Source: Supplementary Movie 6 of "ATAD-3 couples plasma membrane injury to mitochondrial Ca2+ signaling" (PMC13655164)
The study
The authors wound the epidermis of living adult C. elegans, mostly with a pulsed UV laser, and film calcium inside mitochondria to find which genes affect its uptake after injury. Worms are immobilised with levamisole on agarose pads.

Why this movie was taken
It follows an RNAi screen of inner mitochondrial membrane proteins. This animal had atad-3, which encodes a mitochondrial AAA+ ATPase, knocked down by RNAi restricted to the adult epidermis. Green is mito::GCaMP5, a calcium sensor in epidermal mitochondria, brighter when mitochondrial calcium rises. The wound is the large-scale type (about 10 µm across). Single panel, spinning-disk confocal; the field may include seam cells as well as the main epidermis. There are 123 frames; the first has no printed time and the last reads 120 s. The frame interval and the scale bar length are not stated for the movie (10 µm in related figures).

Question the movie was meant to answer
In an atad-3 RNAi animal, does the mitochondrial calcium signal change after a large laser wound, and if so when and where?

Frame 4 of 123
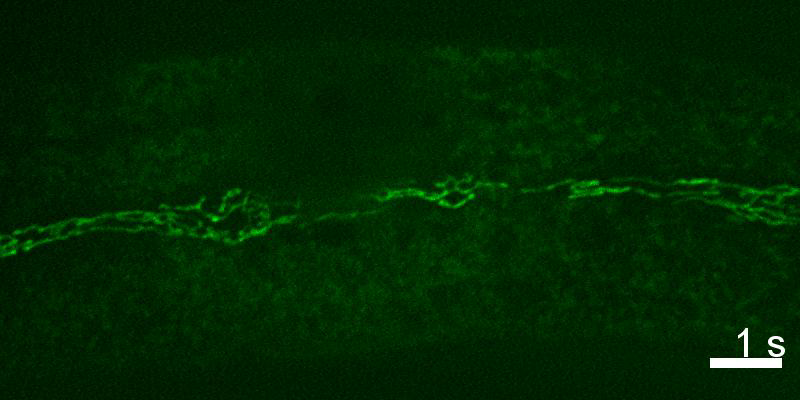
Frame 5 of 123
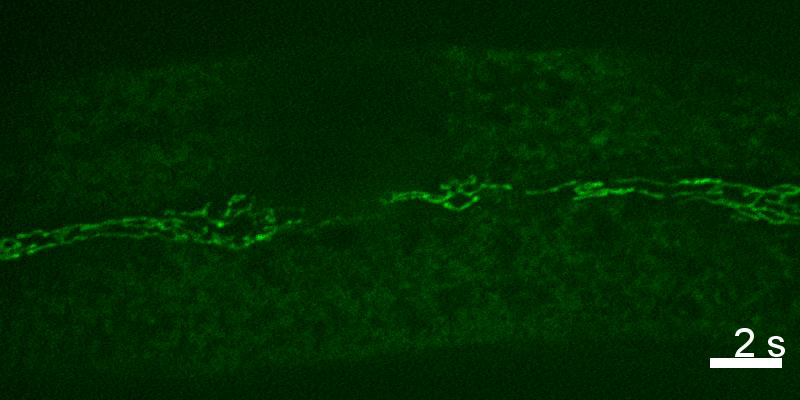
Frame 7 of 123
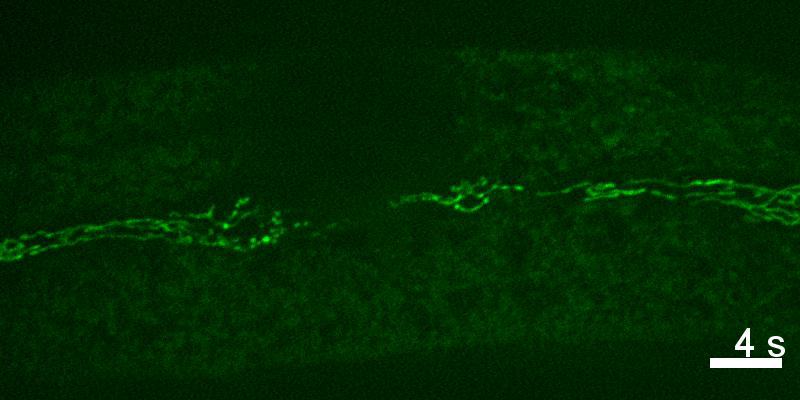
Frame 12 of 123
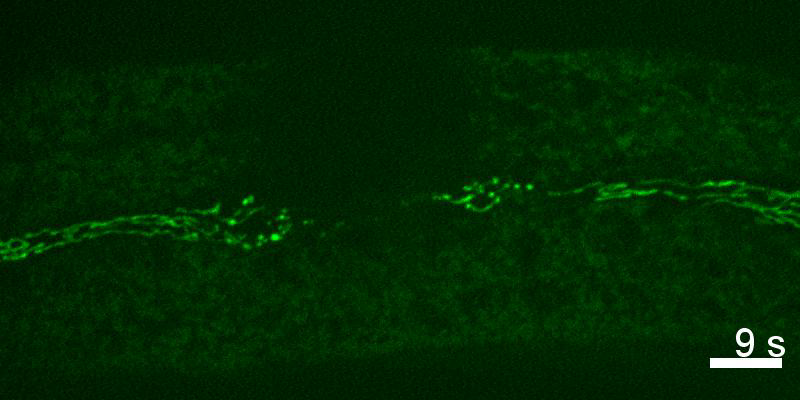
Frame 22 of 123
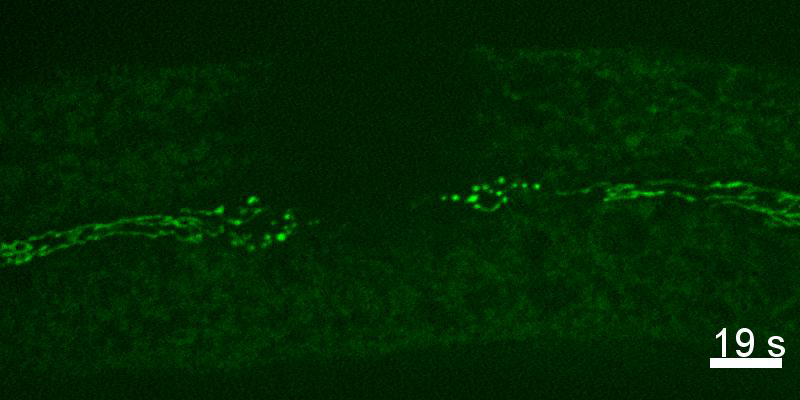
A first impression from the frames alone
A fast diffuse rise crosses hyp7, but no individual mitochondria flare in two minutes. Seen: hyp7 haze rises by frame 4, first near the wound, and reaches the ends of the field by about frame 6-7. It then stays raised, and no hyp7 or seam mitochondria become bright by 120 s. Known: MCU uptake needs both raised cytosolic calcium and inner-membrane potential. Inference: the wound signal propagates but is poorly transferred into the matrix, as expected if ATAD-3 loss weakens the potential, MCU assembly or cristae. This is one animal with no control in the movie, and weak matrix uptake could be hidden in the haze.

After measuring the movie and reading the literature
Faint wound glow spreads; main-skin mitochondria stay dim
After a laser wound in one worm with reduced ATAD-3, a faint diffuse glow crossed the main skin cell in about three seconds without the bright mitochondrial flare seen in three other large-wound movies; a similar glow in those movies suggests, without proving, that some of the 'mitochondrial' calcium sensor sits outside mitochondria.

A large wound sends calcium through the epidermal cell hyp7, and normally mitochondria take it up and light up. In this one atad-3 RNAi animal the first step is visible and the second largely is not. A diffuse rise begins near the wound in the first post-wound frame, is strongest across the seam, and reaches both ends of the field within two to three seconds. It travels outward on both sides while seam sharpness stays constant, so a focus jump is unlikely. None of three hyp7 regions flares by 120 s; the same measure catches the flares in Movies 3, 4 and 5. Movie 3 is slow, but by 118 s its brightest hyp7 pixels have risen about four-fold against two-fold here.

The first reader needs two corrections. The haze is not evenly sustained: opposite the wound it loses about two thirds by frame 80. And seam mitochondria do brighten, about 1.6- to 2-fold within a second on the left. The sensor therefore responds in this animal, though in another cell type; the paper attributes the seam signal to low ATAD-3.

What is the haze? The deciding tests (separate cytosolic sensor, mitochondrial marker, ionophore, control RNAi movie) cannot be run on these files, and the mitochondria-versus-gap test fails in this movie. Other movies give indirect evidence. A diffuse wave appears in three of five opened, one animal each. In Movie 3's left field the gaps rise at least about as much as the mitochondria, before the flare; Movie 5 agrees weakly; Movie 4's flare shows the reverse, as it should. The simplest reading is that some mito::GCaMP5 lies outside the matrix and reports the known cytosolic wound signal. Against this, texture here grows up to 1.9-fold rather than falling, so some matrix uptake may hide in the haze.

The missing flare is the paper's own conclusion. Its controls weaken two suggested causes: membrane-potential dye was not significantly changed and MCU-1 was intact. Cristae were abnormal, though the authors argue against a structural cause. Cause was not tested here.

I did not find the haze described. In review the authors wrote that no cytosolic or non-mitochondrial sensor signal was detectable; Movie 3 speaks against that. Mean hyp7 signal here rises 0.7- to 2.8-fold over baseline without a flare, which could affect dF/F0; Supplementary Figure 3d does plot residual atad-3 signal.

Limits: one atad-3 animal, one frame per second, unknown display scaling, main Figure 2 unavailable, and Movies 3 and 4 apparently swapped. Overall: a probable ordinary cytosolic wave plus a published block, with a sensor caveat.

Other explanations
1. Weak true matrix uptake blurred in dim, fragmented mitochondria (about 22% as main source; a minor share is likely). For: hyp7 texture grows up to 1.9-fold here, whereas in Movie 3's left field it falls during the haze; atad-3 cKO mitochondria are small and dim; Supp. Fig. 3d plots atad-3 dF/F0 at about 3-5 at 5-60 min; upper-right skew does not fall (1.24->1.43). Against: skew falls at lower left (0.64->0.3) and mostly at lower right, as dark holes in bright cytosol would give. 
2. Focus or position shift (about 10%). For: tissue moves, and the left edge keeps its rise. Against: outward travel on both sides and constant seam sharpness. 
3. Import failure after atad-3 RNAi enlarges the cytosolic pool (possible contributor, untested). For: mito::GFP is about halved in the cKO; PMC2765634 could not exclude reduced GFP transport. Against its being needed: haze occurs in Movies 3-5 without atad-3 RNAi. 
4. Laser flash or autofluorescence (<3%): the signal propagates and lasts.

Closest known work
Nearest, opened: PMC13655164 (source), same movie and same no-flare result; it does not describe the haze in what I read and its authors deny non-mitochondrial sensor signal. Left as new: the haze, its recurrence in three other movies, and its possible effect on dF/F0. 
PMC7044169 (opened, passages): wounding raises cytosolic calcium in the same tissue via GTL-2, mcu-1 lowers mitochondrial uptake; no sensor haze in passages read. 
PMC2765634 (opened, passages): atad-3 RNAi changes mitochondrial shape; reduced GFP transport not ruled out; no wounding. 
PMC10797690 (abstract opening only): ATAD3A at ER-mitochondria contacts and mitochondrial calcium in heart. 
PMC7696937 (abstract opening only): mitochondrial calcium without MCU in worm pharynx. 
The earlier worm wound-calcium papers (references 23 and 26 of PMC7044169) were not opened.

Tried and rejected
Mask test in the main movie: rejected; the values (about 0 on bright pixels, +11 on dark) are what loss of registration plus regression to the mean gives. Frame-4 texture: not used, tissue moved (correlation 0.01). Left-edge persistence as sustained calcium: not relied on. 
Measurements against my reading: main-movie texture rises rather than falls; upper-right skew rises; Movie 3's right field gains texture during the haze (64->395), because some mitochondria there light up at once; Movie 5's right field likewise; Movie 5's haze is only 5-9 levels on the left. 
Comparing haze brightness between movies as sensor amount: rejected, display scaling unknown. Search for mitochondrial GCaMP leak: no matching paper. One run crashed and was redone.

